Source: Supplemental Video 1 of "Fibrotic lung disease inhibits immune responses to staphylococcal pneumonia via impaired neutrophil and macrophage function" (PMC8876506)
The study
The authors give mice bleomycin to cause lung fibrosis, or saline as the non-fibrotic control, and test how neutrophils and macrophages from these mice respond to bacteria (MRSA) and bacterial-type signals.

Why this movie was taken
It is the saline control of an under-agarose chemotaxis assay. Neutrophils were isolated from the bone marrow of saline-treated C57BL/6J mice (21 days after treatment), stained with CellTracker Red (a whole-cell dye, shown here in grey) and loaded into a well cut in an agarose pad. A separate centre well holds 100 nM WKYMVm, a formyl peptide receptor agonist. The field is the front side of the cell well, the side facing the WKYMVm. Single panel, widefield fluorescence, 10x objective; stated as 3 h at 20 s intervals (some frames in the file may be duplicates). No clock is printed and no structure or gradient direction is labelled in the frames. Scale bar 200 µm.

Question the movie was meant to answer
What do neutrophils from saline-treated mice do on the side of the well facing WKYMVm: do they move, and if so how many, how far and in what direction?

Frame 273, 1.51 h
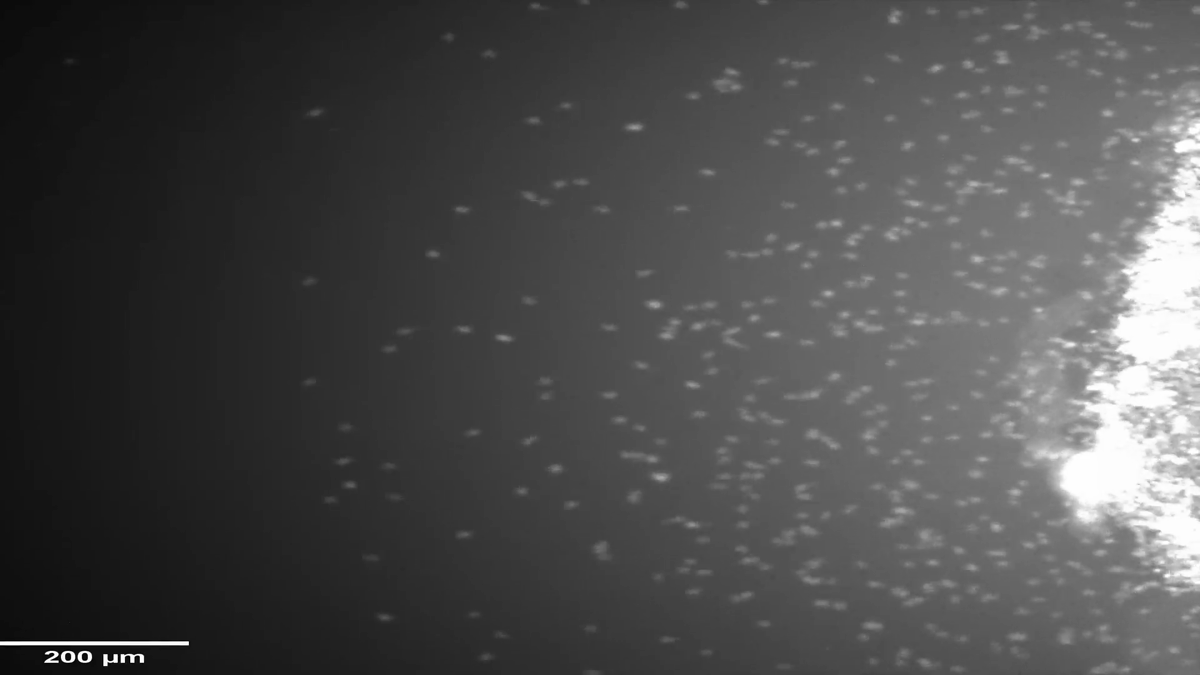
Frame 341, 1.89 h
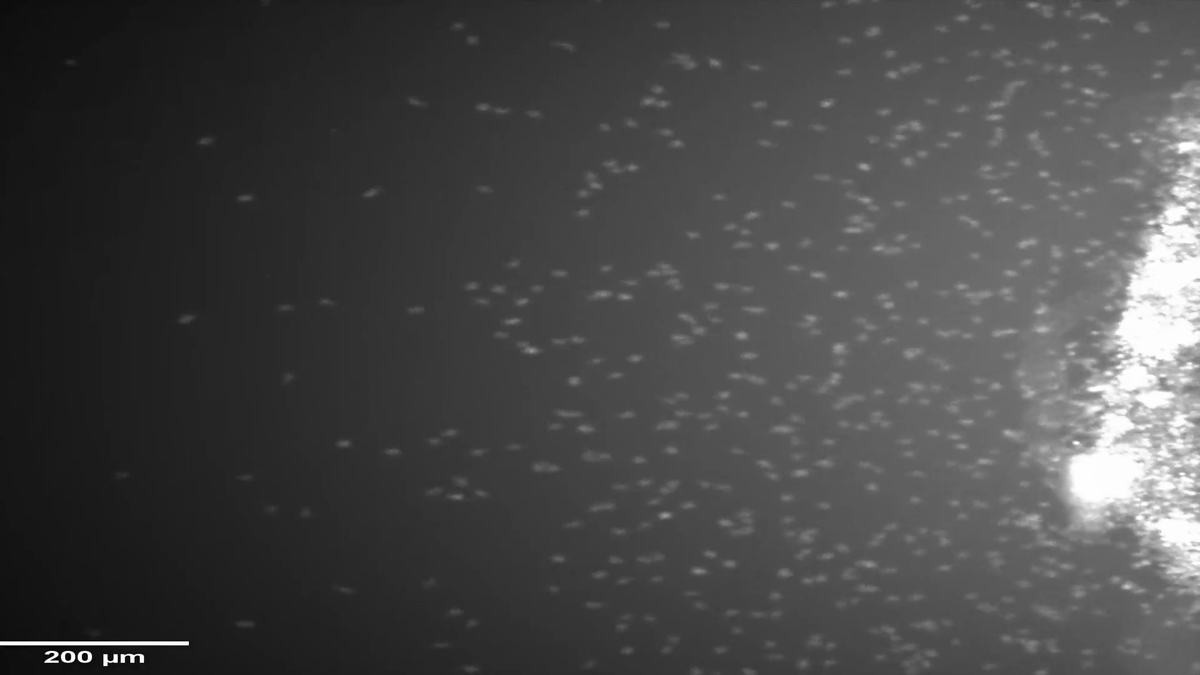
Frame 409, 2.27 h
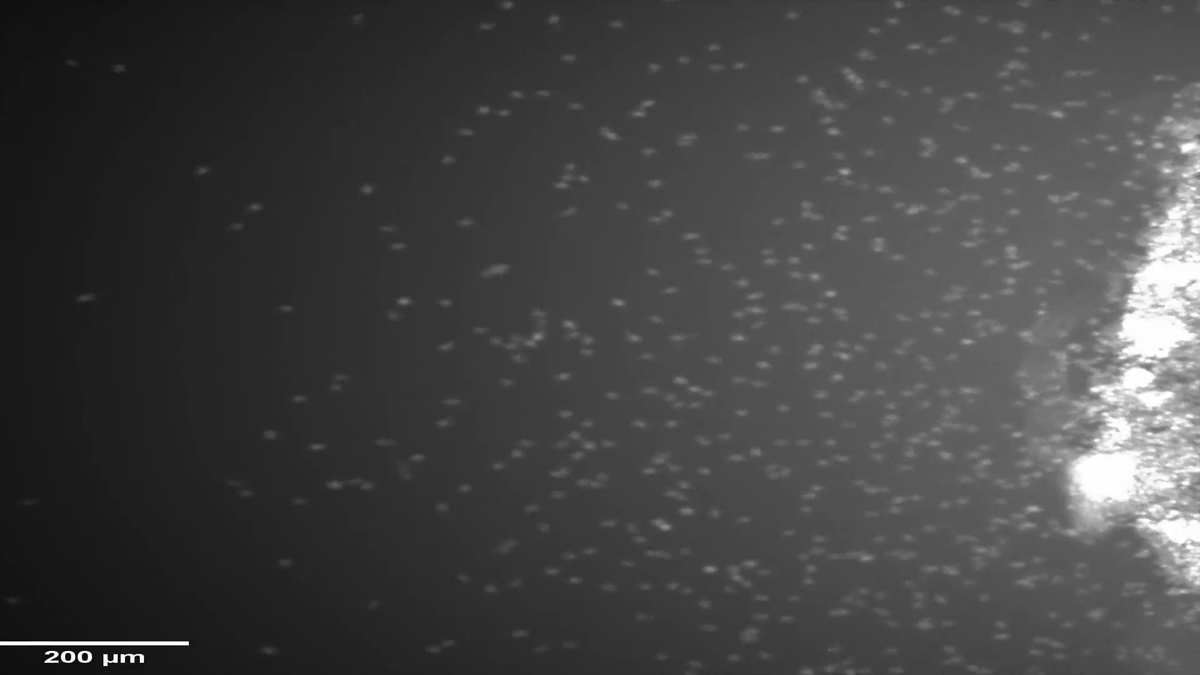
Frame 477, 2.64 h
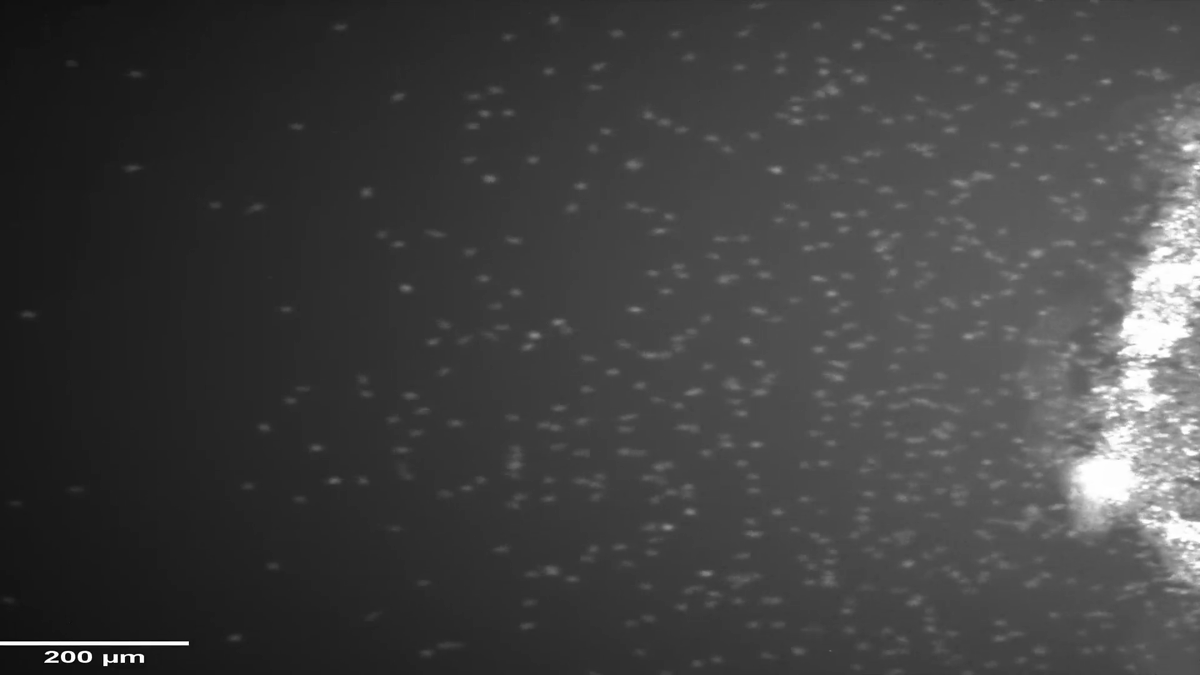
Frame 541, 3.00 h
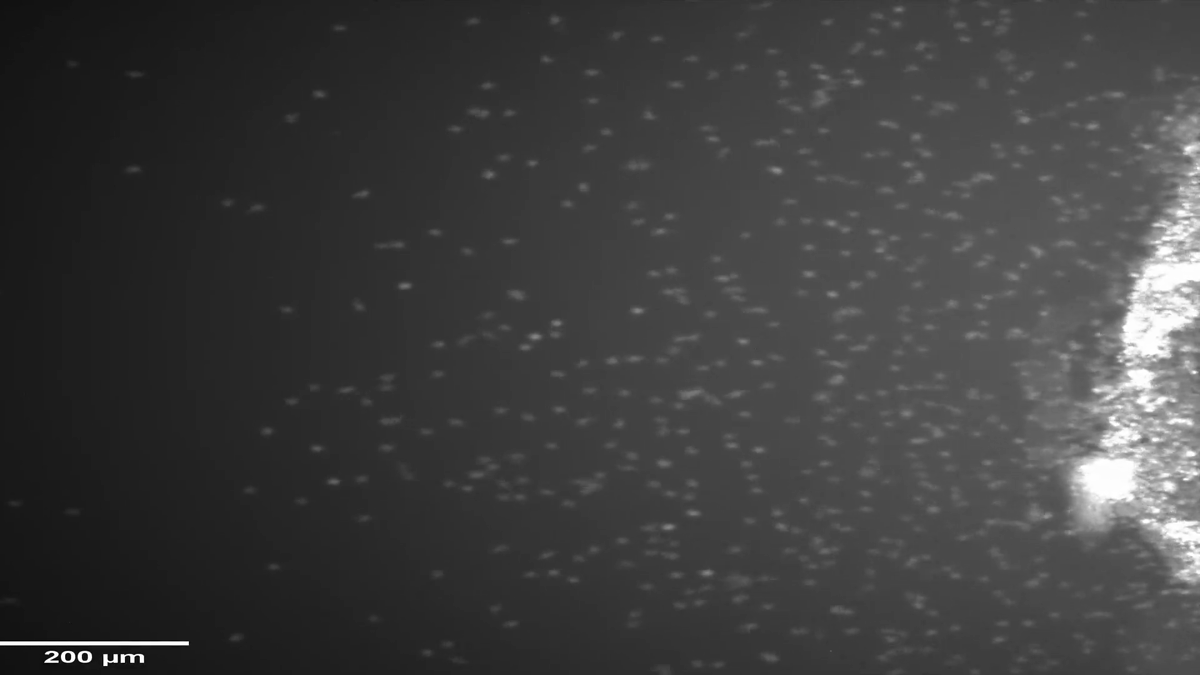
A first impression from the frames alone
Almost the whole migrating population comes to rest within 3 h. Seen: median speed over five minutes falls from about 10-11 µm/min at 0.4-0.8 h to about 6 at 1.5 h, 3 at 2.27 h and 0.6 at 3.0 h, when about two-thirds barely move. The background does not predict an arrest. Inference: receptor desensitisation, a flattened gradient, failing viability or light dose could each do it, and the movie does not separate them. If it is a programmed stop it matters for how long a single bacterial cue can drive recruitment.

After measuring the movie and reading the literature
Neutrophils crawl out, then most stop
In one movie, white blood cells crawling toward a bacterial-type signal move at about 12 µm per minute until about 1.3 h and then slow down until, at 3 hours, only about 20 of 263 in view still move faster than 3 µm per minute; what stops them was not tested, and microscope light is not excluded.

No test of cause can be run on these files: there is no fresh peptide, viability dye or low-light field. What follows separates what is seen from what is guessed.

Seen. Neutrophils from saline-treated mice leave the well from about 0.4 h toward the WKYMVm side. With the vertical squeeze corrected (inferred from frame shapes and Fig. 6D), median speed holds near 12-13.5 µm/min to about 1.25 h, then falls to 7.7 at 1.74 h, 2.9 at 2.24 h and 0.45 at the end. In the last window about 20 of 263 cells per time point exceed 3 µm/min. Of 13 printed long tracks that moved, 11 ended below 3 µm/min and two did not. Late stops are seldom reversed, 1.1% in ten minutes. Repeated frames, drift and lost detection do not explain it. The first reader's observation stands; the speeds given were a little low.

Where else. Video 2 (bleomycin) slows similarly but about half an hour later and incompletely, 41 of about 127 cells still moving. Video 3 (back side) shows no full stop, on only about 17 cells per time point. Video 4 is unusable and Videos 5-6 end too soon.

What it follows. Cells furthest out stop last, not first, and direction fades with speed. This speaks against a stop on reaching high peptide. Tracks starting near the well late are already slow, which suggests that assay time matters, but broken tracks of resident cells contaminate that set, and the matched half-hour delay of exit and stop in Video 2 points the other way. I leave clock against time-since-exit open.

Cause, inferred only. Waning peptide drive leads at about 40%, weakened by the still-moving back-side cells. Light damage is close (about 28%): Videos 1 and 2 fade alike yet stop at different times, but equal illumination is assumed. Crowding (about 20%) fits near-well cells stopping first. Death is less likely (about 10%): dye is kept and cells round only slightly.

Print. The source passages, Fig. 6D-F and Supplemental Table 1 give endpoints and single mean speeds, no stop. Desensitisation limiting migration to W-peptides under agarose is known (PMC9703078), and FPR1-linked arrest is cited in PMC9038224. What remains is a measured time course in one movie with one partial repeat: a new case of a known kind, and a caution that the 3 h endpoint of this pair compares mostly stopped with partly moving cells.

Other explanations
1. Light damage, heat or dye toxicity (about 28%). For: 541 exposures, whole field affected, stops rarely reversed; per-cell signal fades early (-1.16/h at 0.5-1 h, n=11; -0.39 at 1-1.5 h, n=48). Against: fade falls to -0.11 and 0.0/h while the stop completes; Videos 1 and 2 fade alike (-0.26 vs -0.21, -0.11 vs -0.08/h) but stop 0.5 h apart; a few back-side cells still move. Equal illumination is assumed. Speed by distance from field centre is irregular in Video 1 (5.3, 4.0, 3.5, 5.2, 2.7) and flat to slightly falling outward in Video 2 (8.6 to 7.2): no support for, but no refutation of, light damage, since it is confounded with distance from the well.
2. Crowding: depletion, acid, or attractants and oxidants from the packed well (about 20%). For: near-well cells stop first in Videos 1 and 2; Video 1, with more emigrants, stops first. Against: back-side movers beside a packed well; glucose and HEPES present; slow leavers may simply stay near.
3. Death (about 10%). Against: dye kept, count not falling. Shape becomes only slightly rounder (aspect 1.37 at 2.0 h to 1.28 at 3 h), which does not exclude it.
4. Tracking, focus or bleaching artefact (about 2%): checks speak against it.

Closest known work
Nearest, opened: PMC9703078 (passages). Mouse neutrophils under agarose toward W-peptides for 4 h; loss of all four GRKs increases migration. Same species, assay and ligand class. Left as new: only the measured time course of a near-complete stop, in one saline movie with a partial repeat in one bleomycin movie; its figures and videos were not viewed, so a similar time course there is not excluded.
PMC9038224 (opened, passages): GRK2-dependent arrest in swarms via LTB4R1/CXCR2, minor GRK2 effect on FPRs; cites TRPM2-driven FPR1 internalisation that arrests neutrophils in attractant gradients (Wang 2016, not read).
PMC5361430 (opened, passages): human under-agarose fMLP assay fixed at 2 h, endpoint only.
PMC8926156 (Kienle 2021): tried, not available.
PMC5342050, PMC5460230, PMC3897492: abstract openings only.

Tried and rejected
Rejected: repeated frames, stage drift and lost detection, a stop on simply reaching high peptide (furthest cells stop last). Weakened, not rejected: a stop counted from each cell's exit (track breaks), light pattern across the field, death. Failed or not usable: the in-well decorrelation test did not return (a check ended at Video 3, a check stopped at Video 4); Video 4 on every third frame is near debris (p90 5.3, 2.4, 4.1); Videos 5-6 have no scale and end at 1.5 h (Video 5 slows about 25%, Video 6 does not slow). In Video 2, early haze and saturation near the well may hide the first leavers, so its 0.5 h delay is approximate.

